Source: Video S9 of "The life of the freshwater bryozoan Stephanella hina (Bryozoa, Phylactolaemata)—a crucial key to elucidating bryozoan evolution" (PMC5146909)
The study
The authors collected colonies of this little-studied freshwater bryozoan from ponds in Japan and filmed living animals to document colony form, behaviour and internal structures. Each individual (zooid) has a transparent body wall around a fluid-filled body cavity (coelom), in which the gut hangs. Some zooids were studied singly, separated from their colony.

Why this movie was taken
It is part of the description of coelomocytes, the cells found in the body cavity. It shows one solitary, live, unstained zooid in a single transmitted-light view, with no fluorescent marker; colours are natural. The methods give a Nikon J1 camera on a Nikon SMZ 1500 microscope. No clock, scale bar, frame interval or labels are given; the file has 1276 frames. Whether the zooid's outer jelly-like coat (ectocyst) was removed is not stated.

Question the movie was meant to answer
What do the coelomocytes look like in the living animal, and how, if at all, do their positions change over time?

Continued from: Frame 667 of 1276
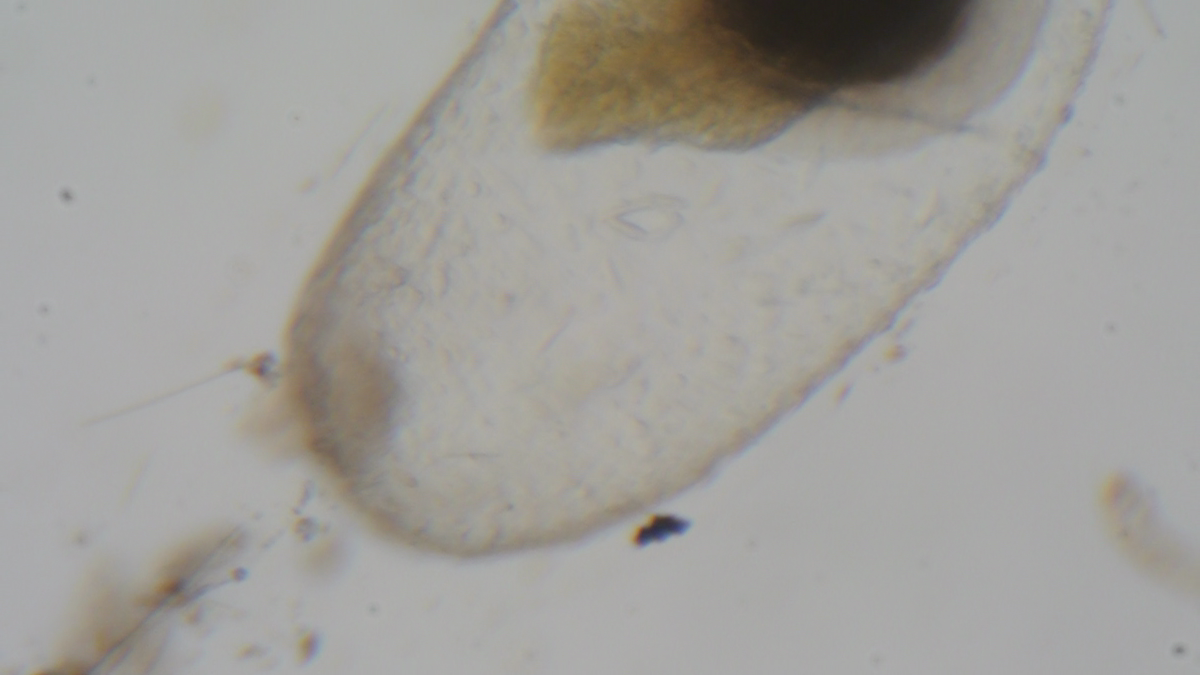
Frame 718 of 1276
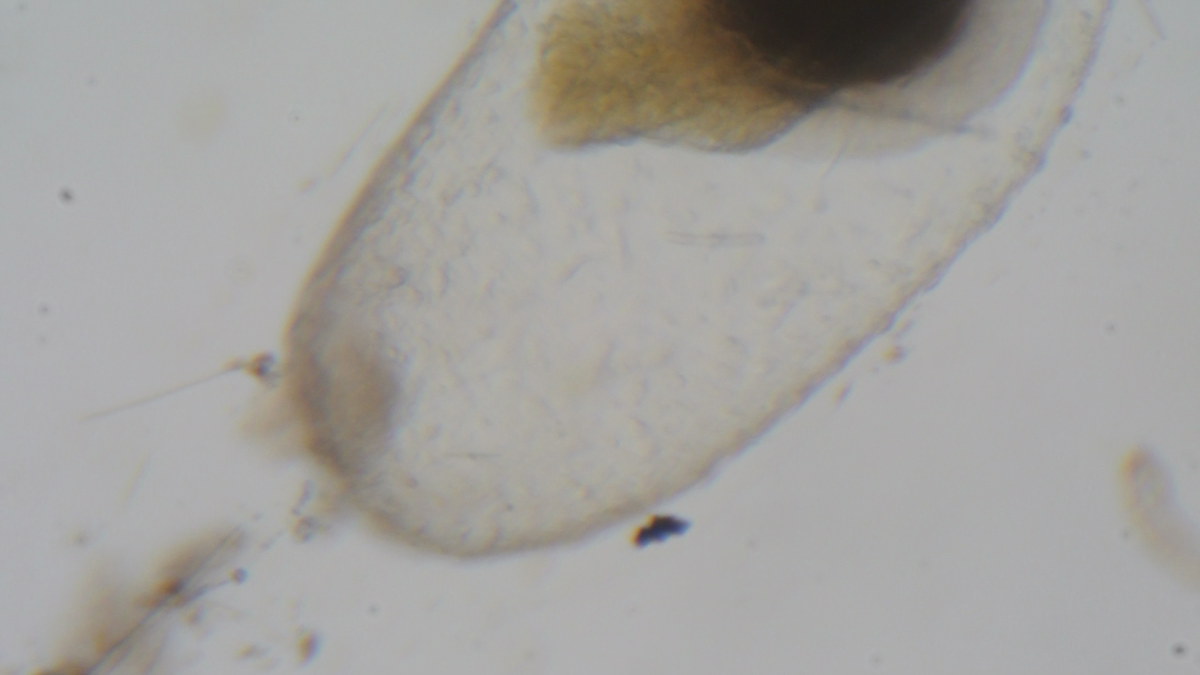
The coelomic current carries another long filament, probably an elongated coelomocyte, through the turn beneath the gut. It emerges near the dense patch, sweeps obliquely into the central stream, swings upright and slows as it tilts through a shallow arch to lie crosswise. There it shows two parallel lines, each about as long as the filament was on its way up, again joined at the trailing end and free at the leading end. A fold made in the turn should halve its length, so a ribbon-like body showing both edges, or two strands lying together throughout, fits better.

Ahead of it, a compact body creeps toward the patch side and extends into a short, tailed hook, so its rounded form was temporary or an end-on view. The eye-shaped outline has separated into its two bodies, which pass one after the other into the descending stream. Another slender body slides along the stomach margin, while the gut holds nearly still.

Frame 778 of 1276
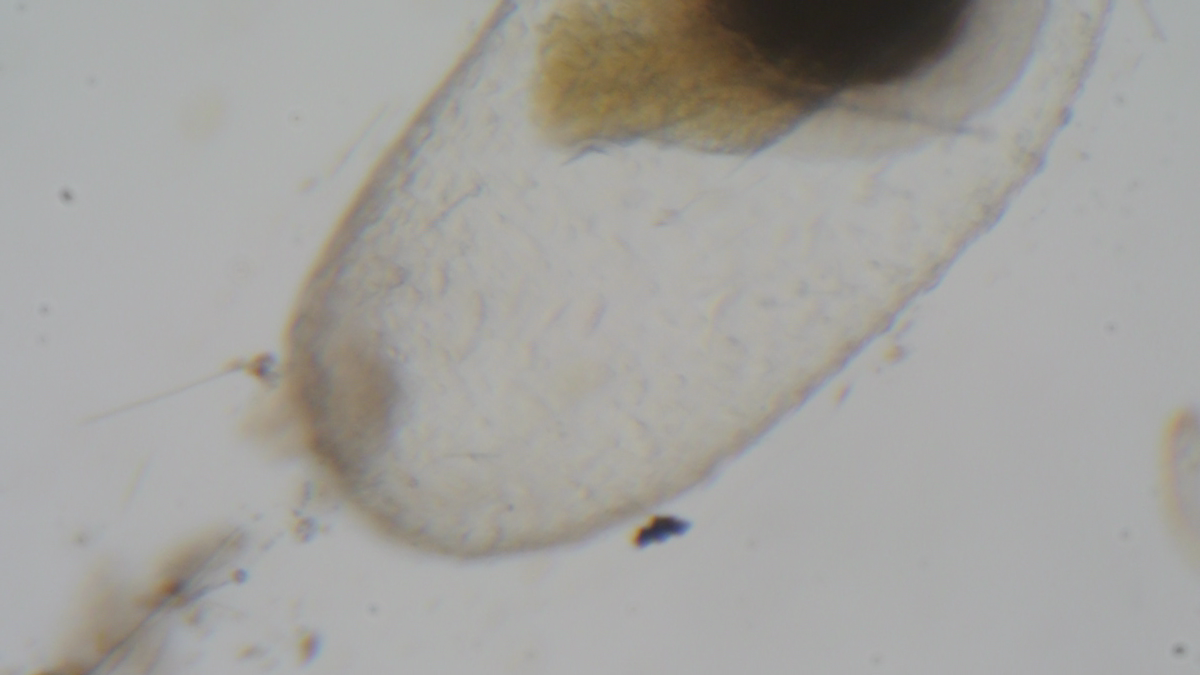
The coelomic current now turns a long filament, probably an elongated coelomocyte, well before it reaches the central zone beneath the gut. The filament rises upright on the patch side of the cavity, bends over at the top into a brief hook, then reappears as a slanted, nearly straight line close to the patch-side wall. The circulation therefore probably includes tighter paths nested inside the larger loop, with opposing flows close enough together to bend a flexible body. Active bending could look the same, and the hook and the slanted line may be two different bodies.

Meanwhile a compact, loop-like body approaches the stomach margin, flattens against it and creeps toward the patch side. Slow flow beside the stomach wall, or light contact with it, would explain this. The parallel pair has left the slow zone, where a short, hooked body now lies. The stomach and body wall hold their form and the short line near the closed end stays anchored, so the stream still runs without visible muscular pumping.

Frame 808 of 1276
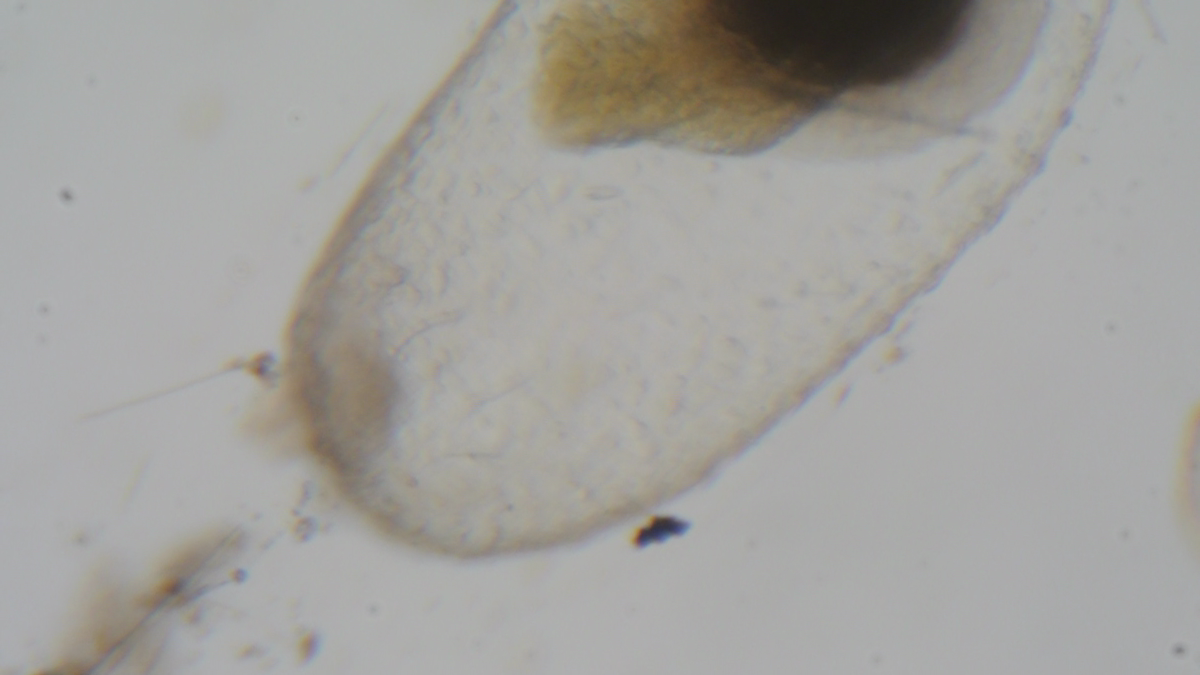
The coelomic current now carries slender bodies, probably elongated coelomocytes, through the lower turn beside the dense patch, which earlier notes could not follow. The body flattened on the stomach margin slips off it, tilts into line with the patch-side wall and descends. A straight, narrow body then slides past the patch's inner edge, and soon a long, curved filament swings out toward the central stream, with a fainter one below it. These may be successive views of the same bodies, which would directly join the descending and rising streams, but identity is not certain.

A small body briefly shows against the patch and then fades, so fluid probably also passes in front of this tissue. The patch itself keeps its form.

A narrow, closed outline now lies crosswise beneath the gut; it could be a folded filament or a parallel pair. Slender bodies again rise along the opposite wall to near the strand's wall end. The stomach and body wall show no pumping, so peritoneal cilia remain the likeliest driver.

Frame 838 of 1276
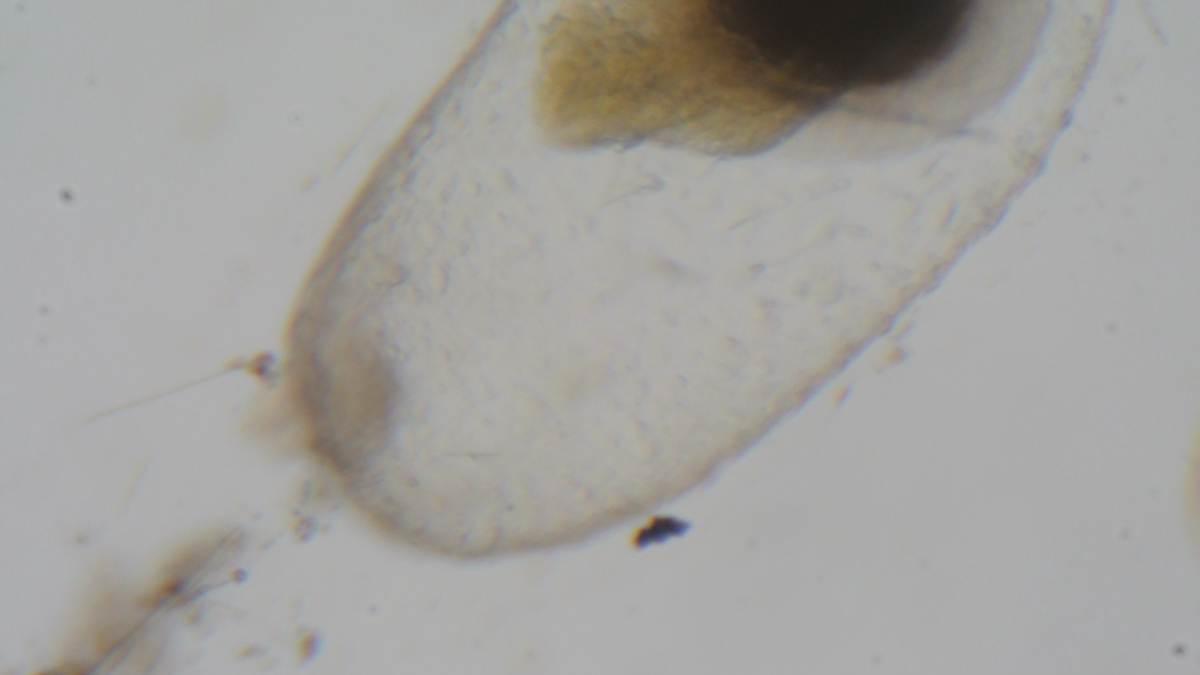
The coelomic current now joins its two rising streams beneath the gut. Several slender bodies, probably elongated coelomocytes, arrive from the wall opposite the dense patch and creep below the stomach toward the patch side, so the stream along that wall also feeds the slow crossing. A blurred body crosses lower in the cavity, probably at another depth, suggesting that the return flow has thickness.

Meanwhile, the faint filament last seen beside the patch can probably be traced through the turn. It climbs obliquely, slows and hooks, becomes a compact, dark-spotted body, then reappears near the stomach as a slanted line with a knobbed end, creeping back toward the patch side. Its roundness is therefore probably a tight fold or an end-on view of a tumbling body, not a separate round cell type. Passive folding remains likely, though active contraction is not excluded. The curved filament ahead of it appears to rise more steeply, toward the stomach's patch-side corner. Gut and wall show no pumping.

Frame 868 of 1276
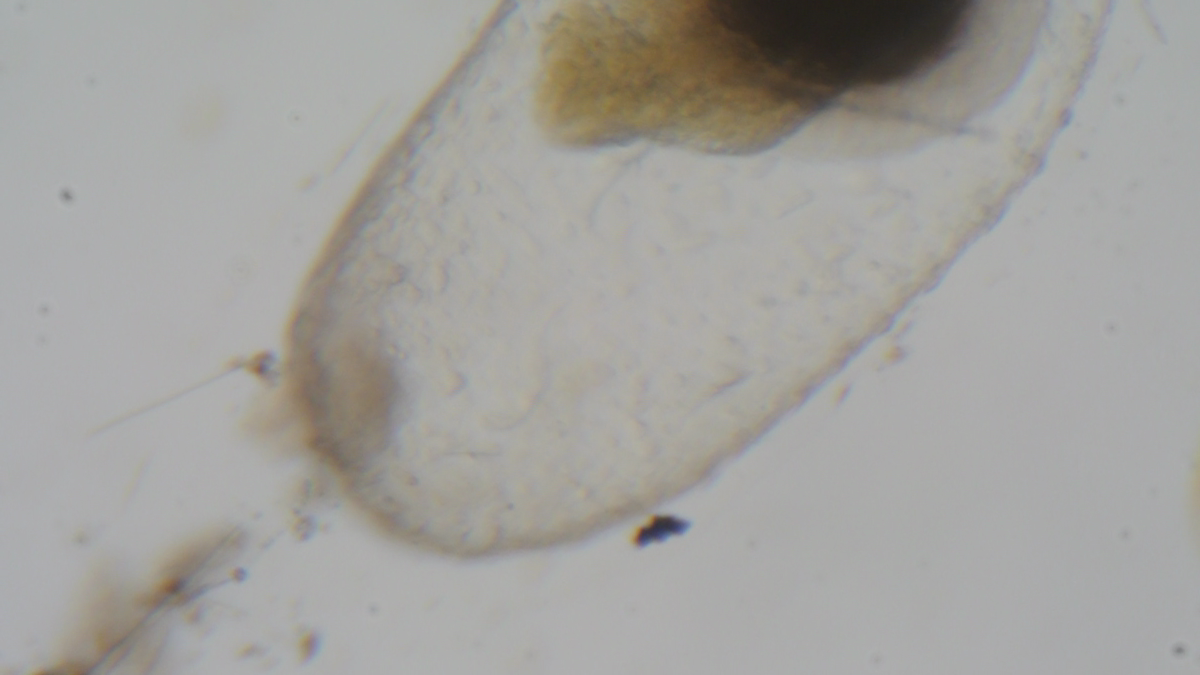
The coelomic current draws out one passenger while delivering another to the stomach. The knob-ended body, probably an elongated coelomocyte, creeps toward the patch-side wall with its thin end leading and its knob trailing. The knob becomes less distinct as a somewhat longer slanted line appears at the head of the descent, followed by a smaller body that has slipped off the stomach margin. The gain in length is modest, so accelerating flow may have opened a small bend at the trailing end, or the body may simply have rotated level with the focal plane. The bodies also pass close enough to be confused.

Soon afterward a long, faint filament sweeps obliquely into the central stream and steepens. A curved, upright filament then reaches the stomach margin, probably the same one. It could be the knob-ended body taking a short inner loop, or a new arrival from beside the dense patch.

More curved bodies enter the lower cavity near the patch, and a slender one appears near the opposite wall, so both rising streams remain supplied. Gut and body wall stay still.

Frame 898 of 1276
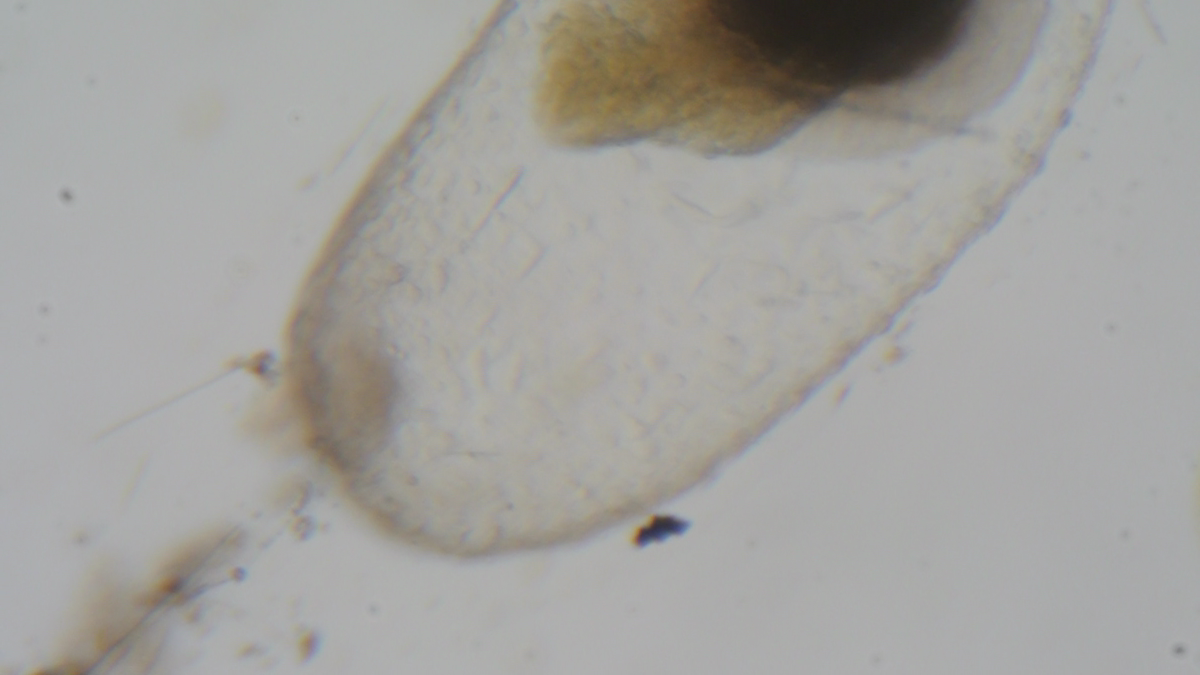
The coelomic current now peels a long filament, probably an elongated coelomocyte, off the stomach and pulls it straight. The filament that had just reached the stomach margin shrinks to a compact dark mark there, then reappears as a line lying along the lobe. Its leading end draws out slowly toward the patch side, and soon the whole body is free, nearly straight and tilted into the descending stream. A rear end held back by slow fluid or light contact with the stomach, while faster flow pulls the front, would produce this. It fits temporary folding, though an end-on view could also explain the compact stage and active crawling is not excluded.

Meanwhile a fainter, long curved filament rises through the central cavity, arches over and settles crosswise below the gut as a broad, open curve creeping toward the patch side. It bends without touching the stomach, so contact is not required for bending. A slender body also climbs the opposite wall toward the strand, while gut and body wall stay nearly still.

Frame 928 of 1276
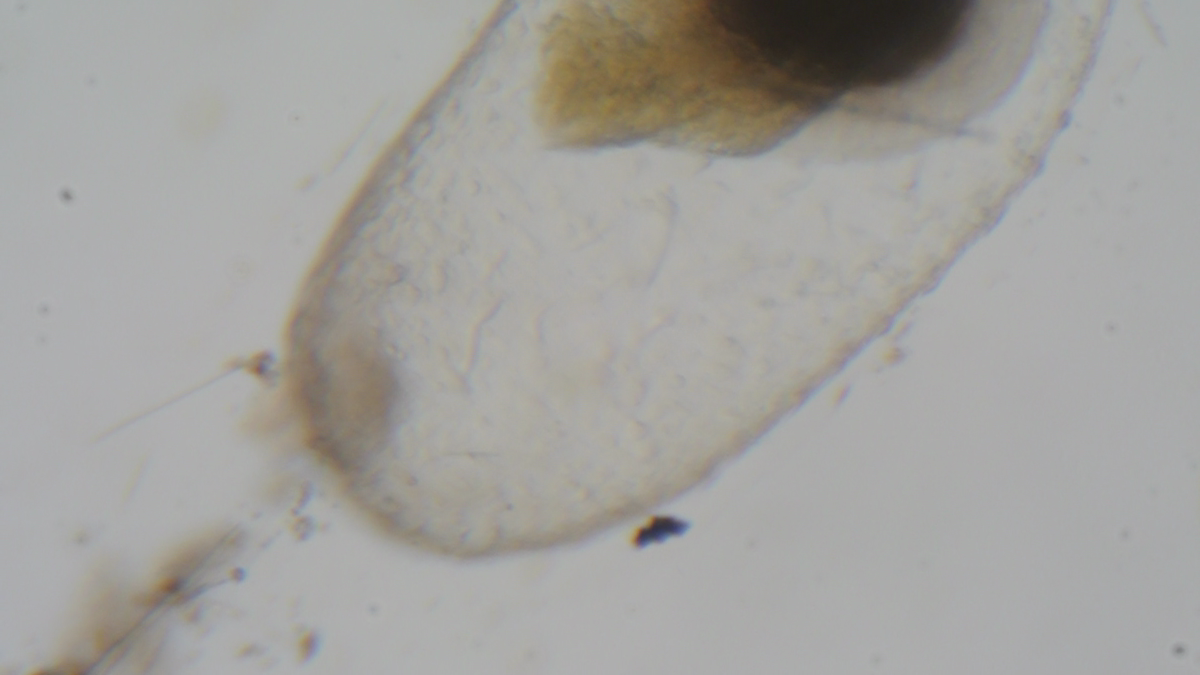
The coelomic current takes one long passenger, probably an elongated coelomocyte, through bending and straightening in a single pass. The broad curve beneath the gut narrows into a shorter, double-lined body as it creeps toward the patch side, then lengthens into a slanted, kinked line that descends more quickly toward the dense patch. The shortening is about a fifth to a quarter, far less than folding in half would give, so a partial bend and some tilt explain it better than a hairpin. The change follows the current, with compression in the slow turn and stretching as flow speeds up. A second small body passes close to it and overlaps it, which may exaggerate the longest stage. The remaining kink suggests that straightening is incomplete; active bending is not excluded.

Meanwhile another long filament sweeps obliquely from the lower cavity into the central stream, climbs quickly and swings upright below the stomach, keeping a gentle curve. A fainter curved body lies lower in the same stream, so its supply continues. Gut and body wall show no pumping.

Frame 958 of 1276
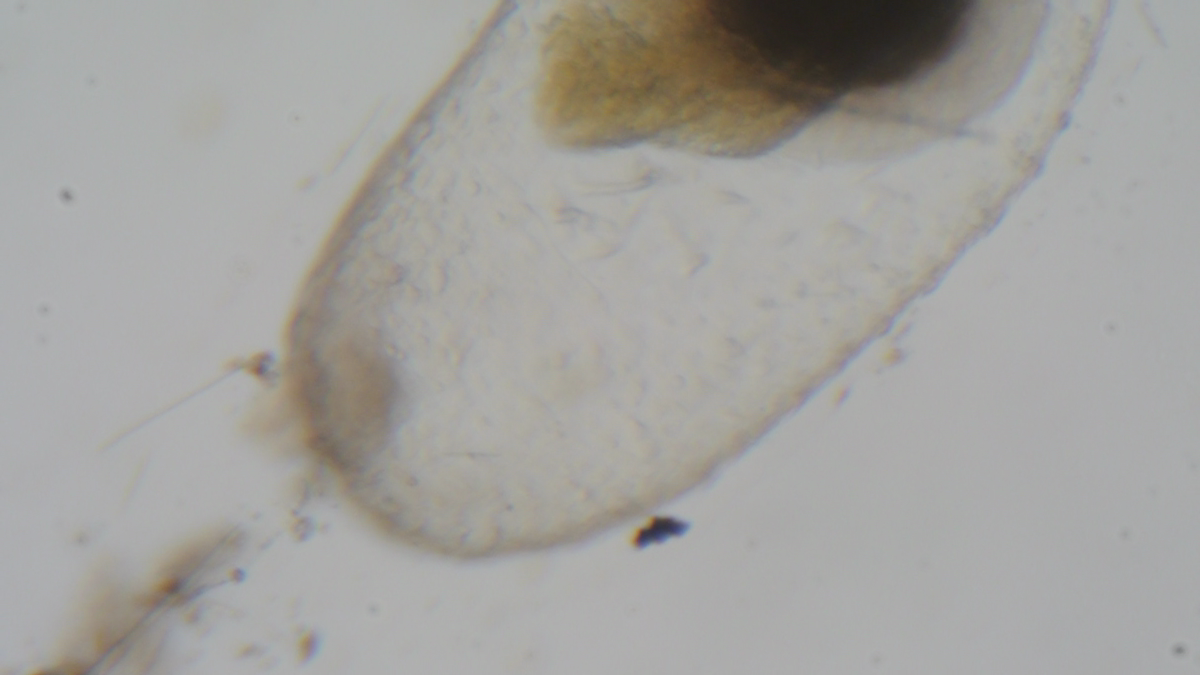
The coelomic current wraps a long filament, probably an elongated coelomocyte, along the stomach before releasing it. The upright filament reaches the lobe quickly; its leading end turns toward the patch side and lies along the margin while its rear still hangs into the cavity, then is drawn in behind. As it slips free, it becomes a narrow, double-lined body creeping crosswise, with a rounded trailing end that later darkens into a knob. It stays about as long as it was when upright, so the stomach has bent it only briefly and has not folded it in half. Its second edge probably came into view as the body rolled along the stomach wall.

Behind it, two fainter filaments climb close together and converge into a Y-shaped outline below the stomach, so this is an overlap rather than one forked cell. A short, hooked body from the strand side creeps across lower down at a similar slow pace, showing that the slow zone reaches some way below the gut. Gut and body wall hold still.

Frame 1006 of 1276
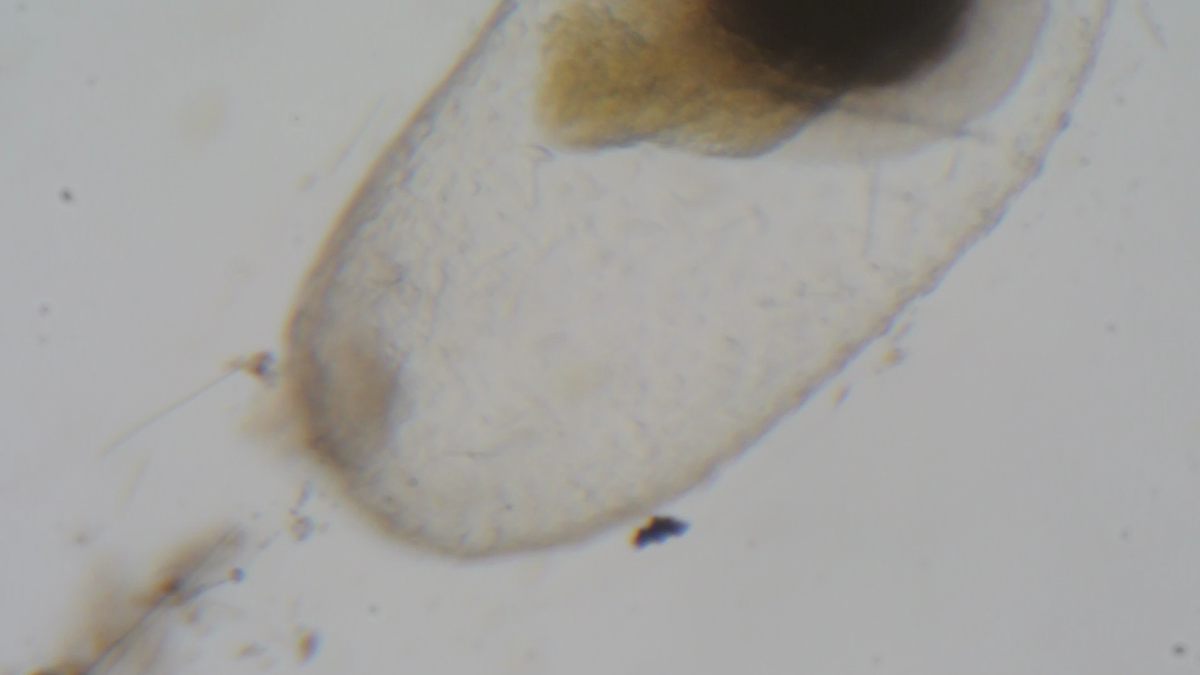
The coelomic current now shows a wider outer loop, joining its descending stream to the rising stream along the opposite wall. A long, gently curved filament, probably an elongated coelomocyte, appears near the closed end, is swept across it faster than anything beneath the gut, veers up along the opposite wall and slows as the upright filament now beneath the gut strand. It can be followed without a break along this route. Another body passing down beside the dense patch suggests where it came from, but that stretch is uncertain. The filament stays nearly straight on this broad turn, whereas bodies turning below the stomach often hook or arch. A broader turn would bend a flexible body less, favouring passive deformation.

Above the patch, another body becomes a dark knob, then a short open V with its bend leading; parallel, nearly straight lines soon lie there. This fits a bent body opening in the descending stream, but a new arrival is possible. A slender body also rises to the stomach's patch-side corner and hooks, so shorter inner paths persist. Gut and wall hold still.

